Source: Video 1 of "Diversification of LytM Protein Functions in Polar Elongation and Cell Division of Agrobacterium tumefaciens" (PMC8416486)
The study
The authors delete, deplete or overproduce LytM-domain proteins, a family that includes cell wall-cutting enzymes and inactive relatives thought to regulate other cell wall enzymes, as well as an amidase. They use microscopy and viability tests to ask what these proteins do in the growth and division of this rod-shaped plant pathogen.

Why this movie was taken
It is the wild-type reference for the time-lapses of mutant and depletion strains. Wild-type A. tumefaciens cells sit on a 1.25% LB agarose pad at room temperature (about 23 °C). Imaging is differential interference contrast (DIC), in greyscale, with no fluorescent marker; the shading shows cell outlines and relief, not a particular molecule. It is a single field with many separate cells at the start. One frame every 10 min, 43 frames, about 7 h; the printed clock runs from 00:00:00 to 00:07:00 and, given the interval, appears to read days:hours:minutes. Scale bar 2 µm.

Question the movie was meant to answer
How do unmodified cells behave on the pad over time, in shape, size, growth and division, as a baseline for comparing the other strains?

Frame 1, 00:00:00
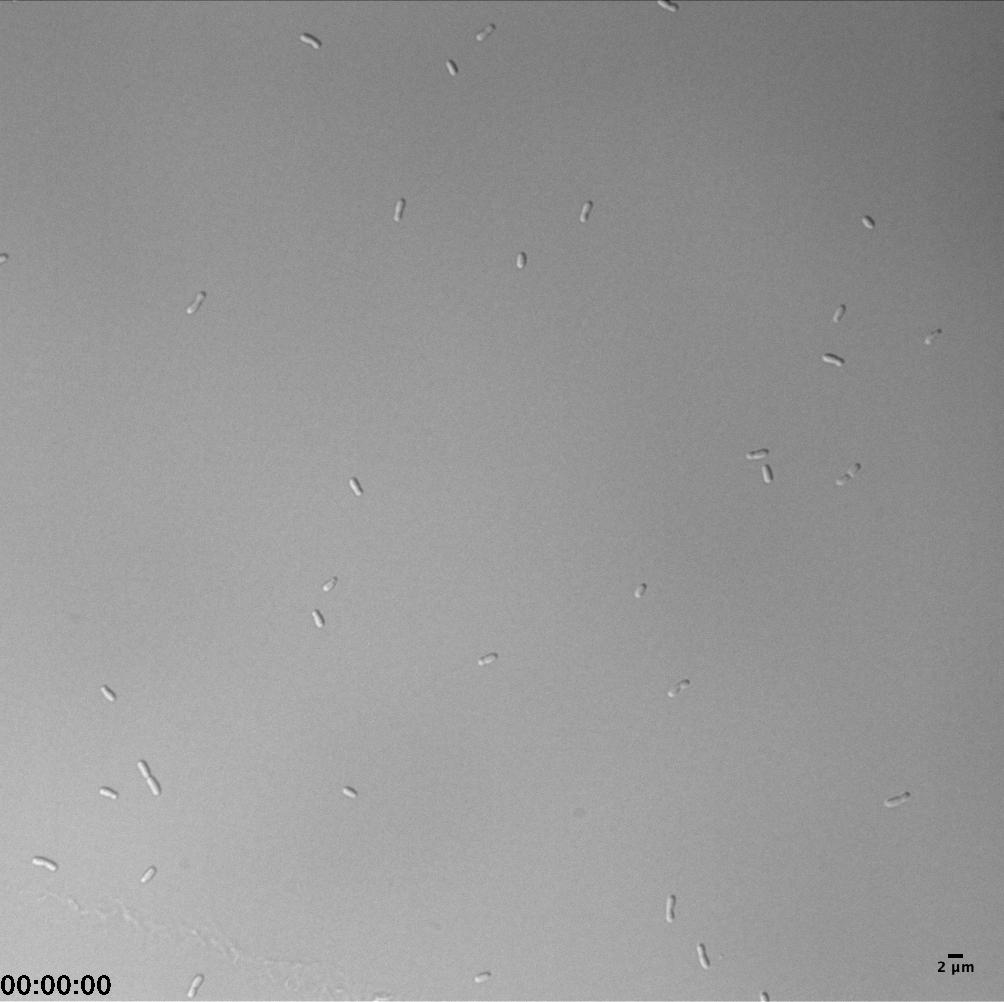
Wild-type *Agrobacterium tumefaciens* cells are starting out on nutrient agar as an unsynchronised population, spread thinly enough that each can found its own microcolony. Each rod is encased in a thin peptidoglycan wall between two membranes, and turgor presses against it, so growth requires old wall to be cut as new wall is inserted. From other work, this species lacks MreB-directed sidewall elongation. A newborn cell extends mainly from its new pole, the one made by the last division, then shifts synthesis to midcell, where FtsZ organises constriction. Amidases and other hydrolases split the shared septal wall so daughters can part, and LytM-domain proteins are thought to cut wall themselves or control enzymes that do. With all of these intact, this strain sets the baseline for length, width, constriction and separation.

The roughly thirty cells in view span the division cycle. Short rods of about 2 µm are probably newborn, and longer ones of 3 µm or more are further along, some with a narrowed waist. One pair about 5 µm long is joined end to end at a deep constriction, so it is near separation. None is swollen, branched or filamentous. A single frame cannot show which cells are viable or growing.

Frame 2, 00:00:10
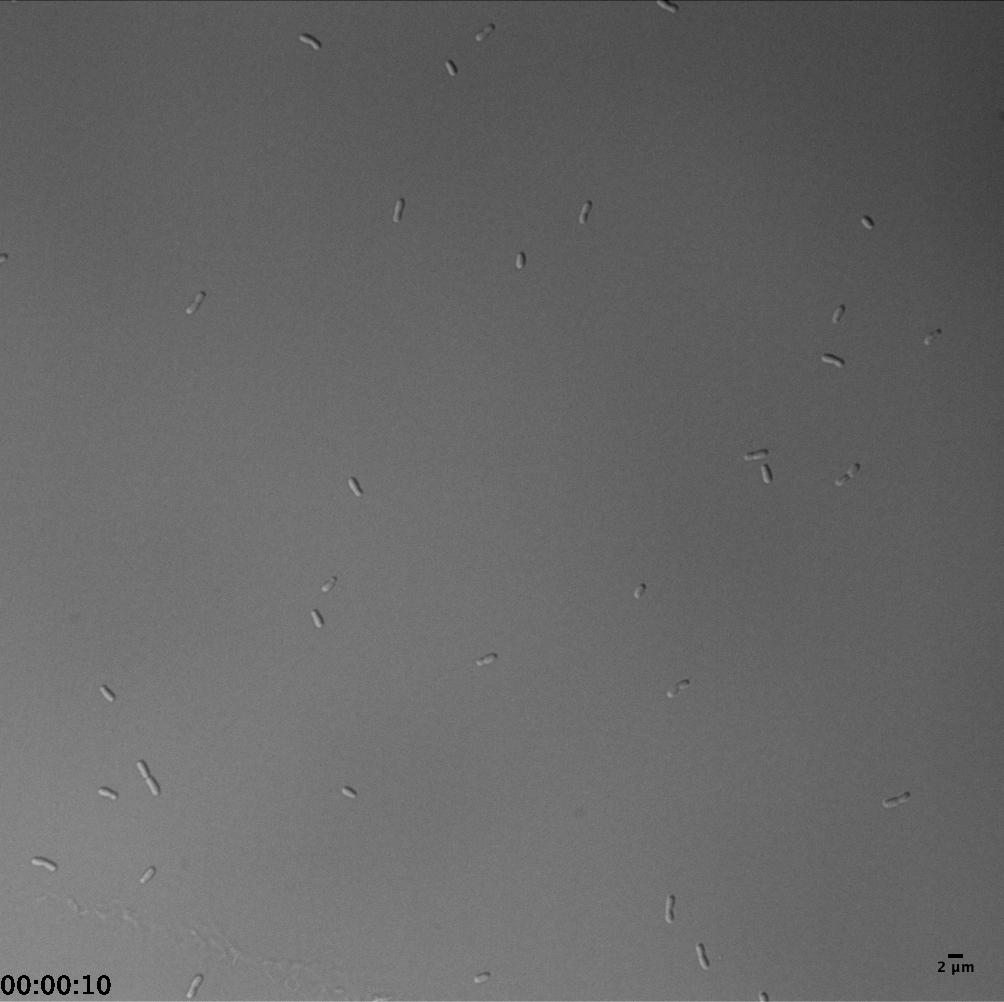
The cells do not measurably change over these ten minutes: none divides, lyses or moves away, and the deeply constricted pair stays joined at its waist. This doesn't show that growth has stalled. If these cells double in roughly two to three hours at this temperature, a 2-3 µm rod would gain only about 0.1-0.2 µm in this interval, close to the limit of what this image can resolve. A short lag while they adjust to the pad is equally possible.

The persistent joint in the pair suggests that the last steps of septal wall synthesis and cutting, or of outer membrane closure, take longer than one interval, though DIC cannot show which step remains. *A. tumefaciens* can swim with flagella, but here every cell keeps its place and orientation, probably held against the agar, so later changes in outline can be followed cell by cell. The overall darkening is a change in illumination, not in the cells.

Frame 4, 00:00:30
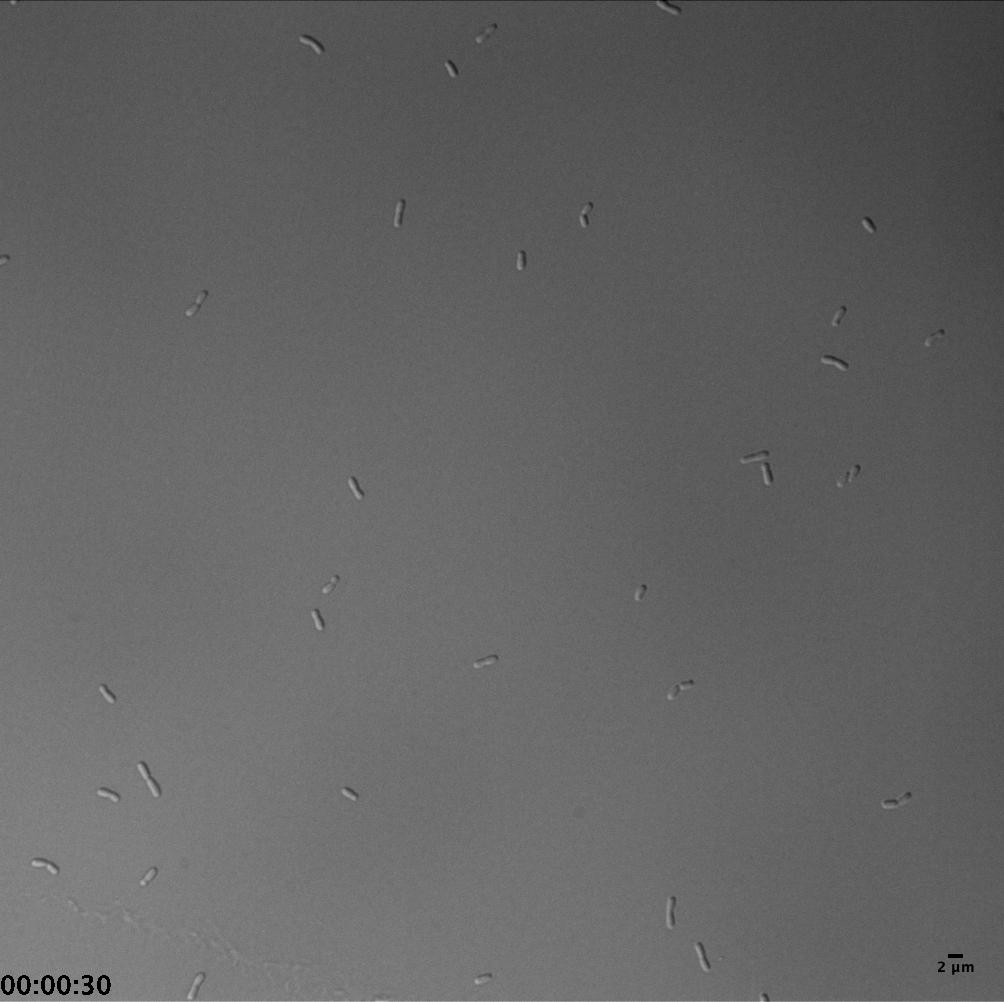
Growth is now visible, so any lag on the pad was short. Several rods have lengthened without getting obviously wider. The upright single rod and the upper member of the L-shaped neighbouring pair have each gained roughly 0.5 µm, a little faster than I assumed earlier. That fits zonal wall insertion rather than swelling, though DIC cannot show whether the new wall is at a pole or midcell.

Other cells are finishing division. Waists have deepened, and at least two cells that were still nearly straight at 20 min are bent at midcell by 30 min, their halves offset like a hinge. Rigid septal wall has probably been cut far enough for the siblings to pivot, while a remnant of wall or envelope may still tether them. In this species the fresh poles that will grow next face each other, so extension there could also push the siblings askew. The long constricted pair remains straight and joined after 30 min, so separation time varies even in wild type.

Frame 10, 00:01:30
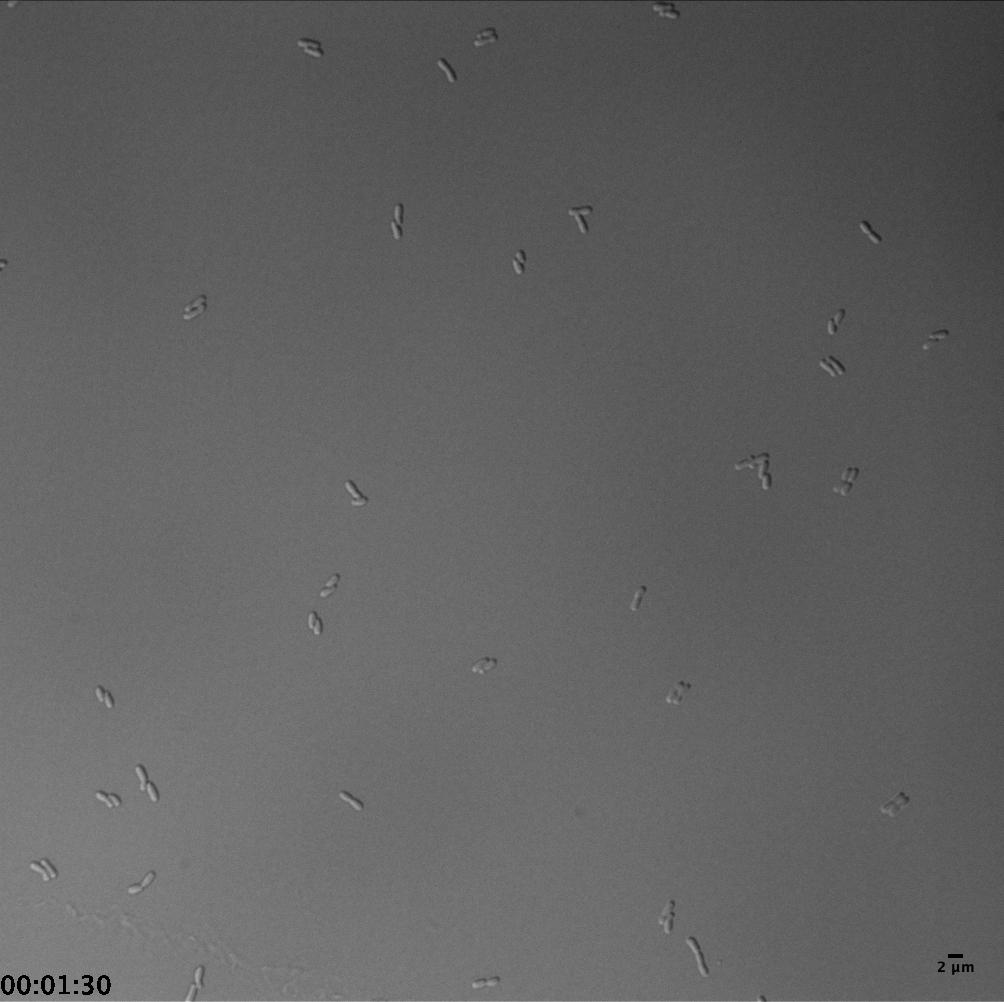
Most of the population has now completed a first division on the pad, and the siblings are sliding past each other rather than moving apart. Pairs that were hinged at 30 min now lie nearly side by side, yet the outer ends of several have barely moved. That is what would be expected if the old poles stay put while the fresh poles, facing each other at the cut septum, elongate and slip past one another. This fits the unipolar growth known for this species, but DIC does not map wall insertion, and adhesion or the moist agar film could also draw siblings together.

The long constricted pair finally kinks and offsets after about 70-80 min, so its last wall or envelope link was slow to give way. Meanwhile, three of the shortest founders have lengthened by about 60-100% since the start without dividing, consistent with early-cycle elongation and a doubling time of roughly one and a half to two hours. No cell visibly swells, branches or lyses, so wall cutting appears well balanced with synthesis.

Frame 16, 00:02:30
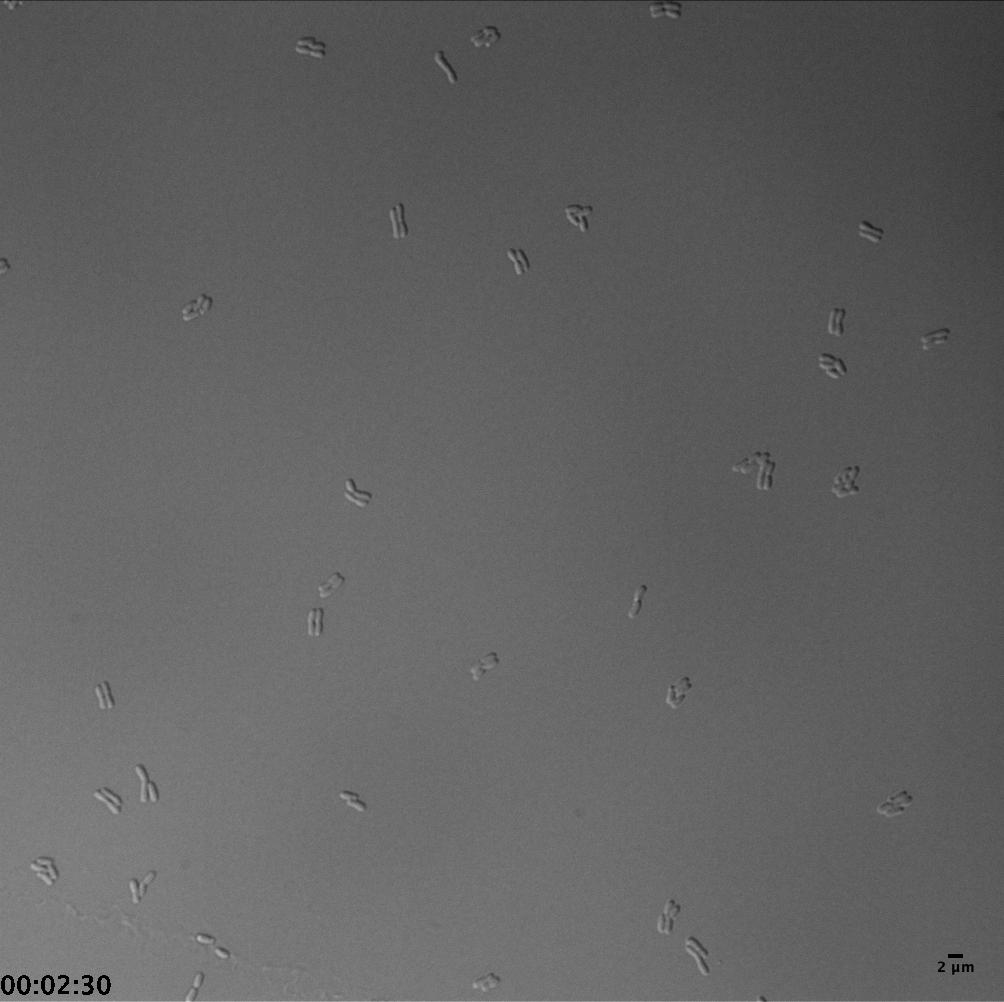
The first-division siblings have elongated alongside each other, and the population is entering a second round of division. Several pairs that were staggered at 01:30 are now parallel rods of about 3-4 µm, each spanning nearly the length of the original pair while its outer ends have barely shifted. This strengthens the case for growth from the facing new poles, though DIC still cannot locate wall insertion.

Many paired siblings now show waists near midcell, so they probably began the cycle together and have switched from elongation to septation. The more advanced founders have passed this point, giving compact clusters of about four cells. Late starters persist: one isolated rod has lengthened to about 4 µm and formed a waist, but has not separated.

Beside the debris trail, the upper rod of a resident end-to-end pair leaves its place between 02:00 and 02:10, and two short cells joined end to end appear about 3 µm away. Together they match the missing rod's length of nearly 4 µm, so they are probably its two daughters, shifted and turned by the liquid film or by swimming as their link to the lower rod failed. Not every cell was firmly anchored.

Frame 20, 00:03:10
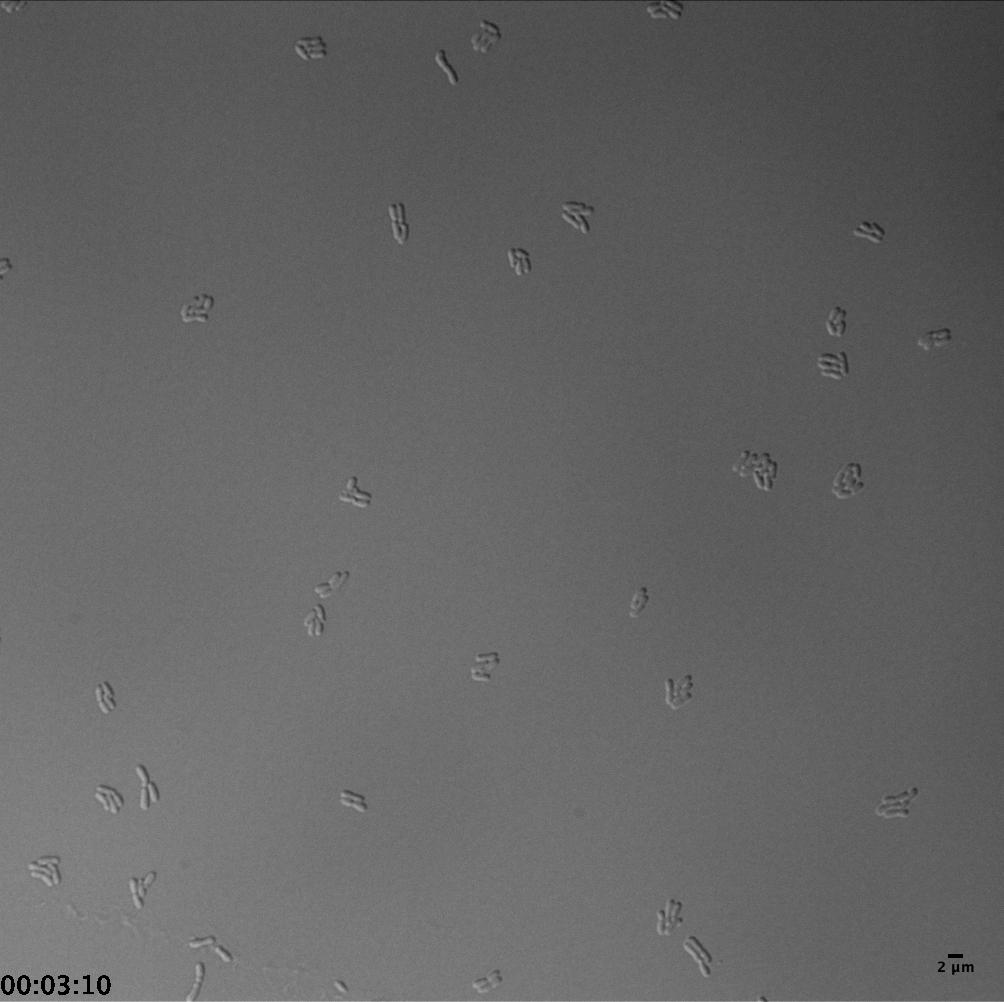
Many sibling pairs are now completing their second division, turning two parallel rods into compact groups of about four. Sisters divide close together but not in lockstep: in one waisted pair, one rod hinges at midcell by 02:50 and the other follows by 03:10. A cell's wall therefore seems to give way once its own septum is mature, probably through locally controlled amidases and other hydrolases, not on a population-wide cue.

The last step can be quick. One isolated, waisted rod folds into two side-by-side daughters between 02:30 and 02:40, unlike the long constricted pair that stayed joined for over an hour. Another isolated rod, near the top, has more than doubled its starting length to about 5 µm and is still undivided.

Groups past this step form stacks of roughly parallel rods, as expected if fresh facing poles again grow past each other, though adhesion or capillary forces could also align them. The two displaced daughters near the debris have lengthened, and one has a waist, so they are growing too. A single small cell lies in the open beside them at 03:10 where none was at 03:00, a true arrival that shows some cells still drift or swim. No cell visibly swells, branches or lyses.

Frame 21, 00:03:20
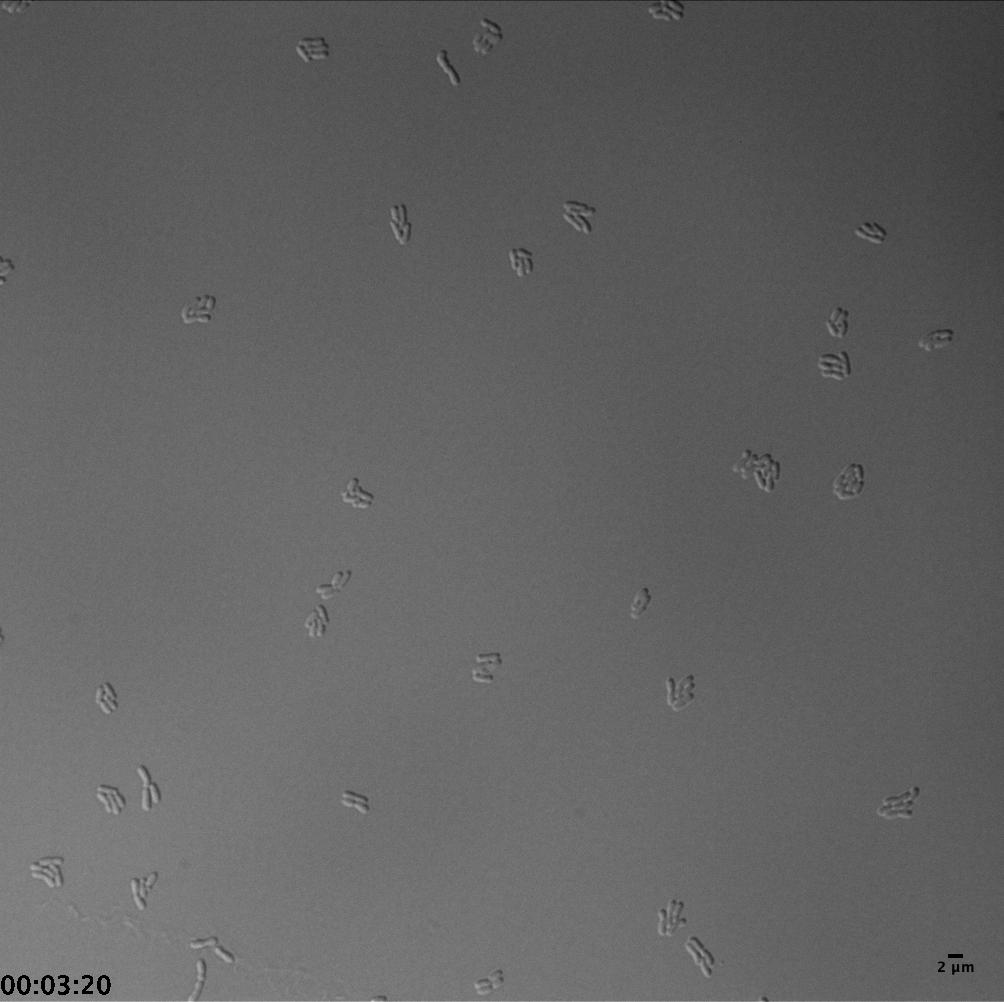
The second division round continues cell by cell, with septal links giving way in some clusters while neighbouring rods stay joined. In the compact group left of centre, waisted parallel rods kink at midcell and their halves pack against an upright sibling. The pair-of-pairs just below it also opens a sharper angle at its joint. Hydrolases have probably cut enough septal wall there for the daughters to pivot, though DIC cannot show whether the envelopes are fully closed. The isolated waisted pair lower down remains unseparated, as does the lone rod near the top. At about 5 µm, that rod is already as long as the constricted pair seen at the start, so its division is late relative to its elongation.

The small cell that had come to rest beside the debris by 03:10 is gone again, and one appears about 5 µm away at the field edge. It is probably the same cell, moved by fluid or swimming, so attachment remains incomplete. Elsewhere, groups hold their arrangement, with no visible lysis or swelling.

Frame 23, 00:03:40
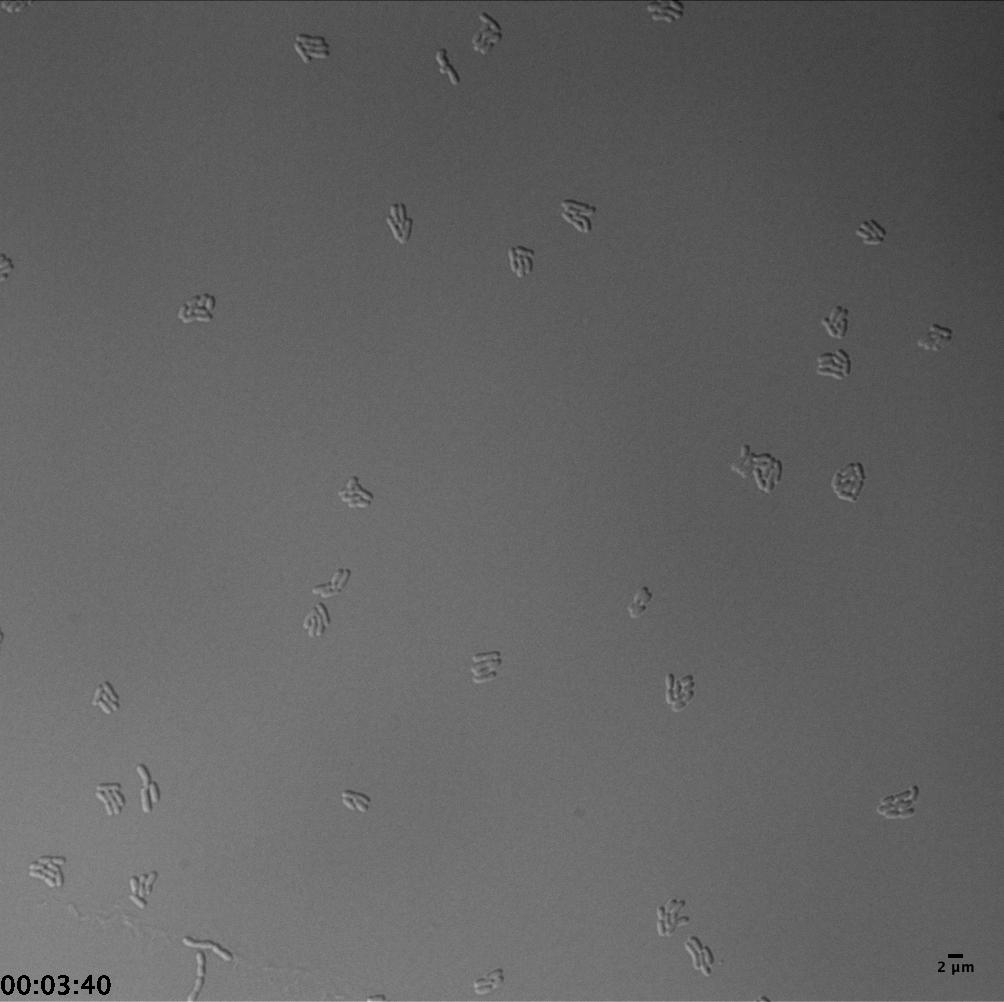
The late dividers are now catching up, so delayed septation in these cells was a matter of timing rather than a block. The lone rod near the top, still nearly straight at 03:20, shows a step at midcell by 03:30, and by 03:40 one facing end juts out sideways at the joint. It reached about 5 µm first, so even wild type varies in how far a cell elongates before its septum gives way.

In the isolated lower pair, one waisted rod folds into two short daughters within 20 min, but its sister only bends and stays one long piece, leaving a group of three. Sisters of the same age can therefore differ in whether their septum gives way. Several pairs toward the right also kink or fan out. Septal hydrolases have probably cut enough wall for the daughters to pivot, although DIC cannot exclude a remaining envelope link.

Groups already past this step are tightening as their staggered rods come alongside one another, consistent with new-pole growth or capillary packing. The angled pair by the debris straightens and spans farther, through growth, drift or both. No lysis or swelling is visible.

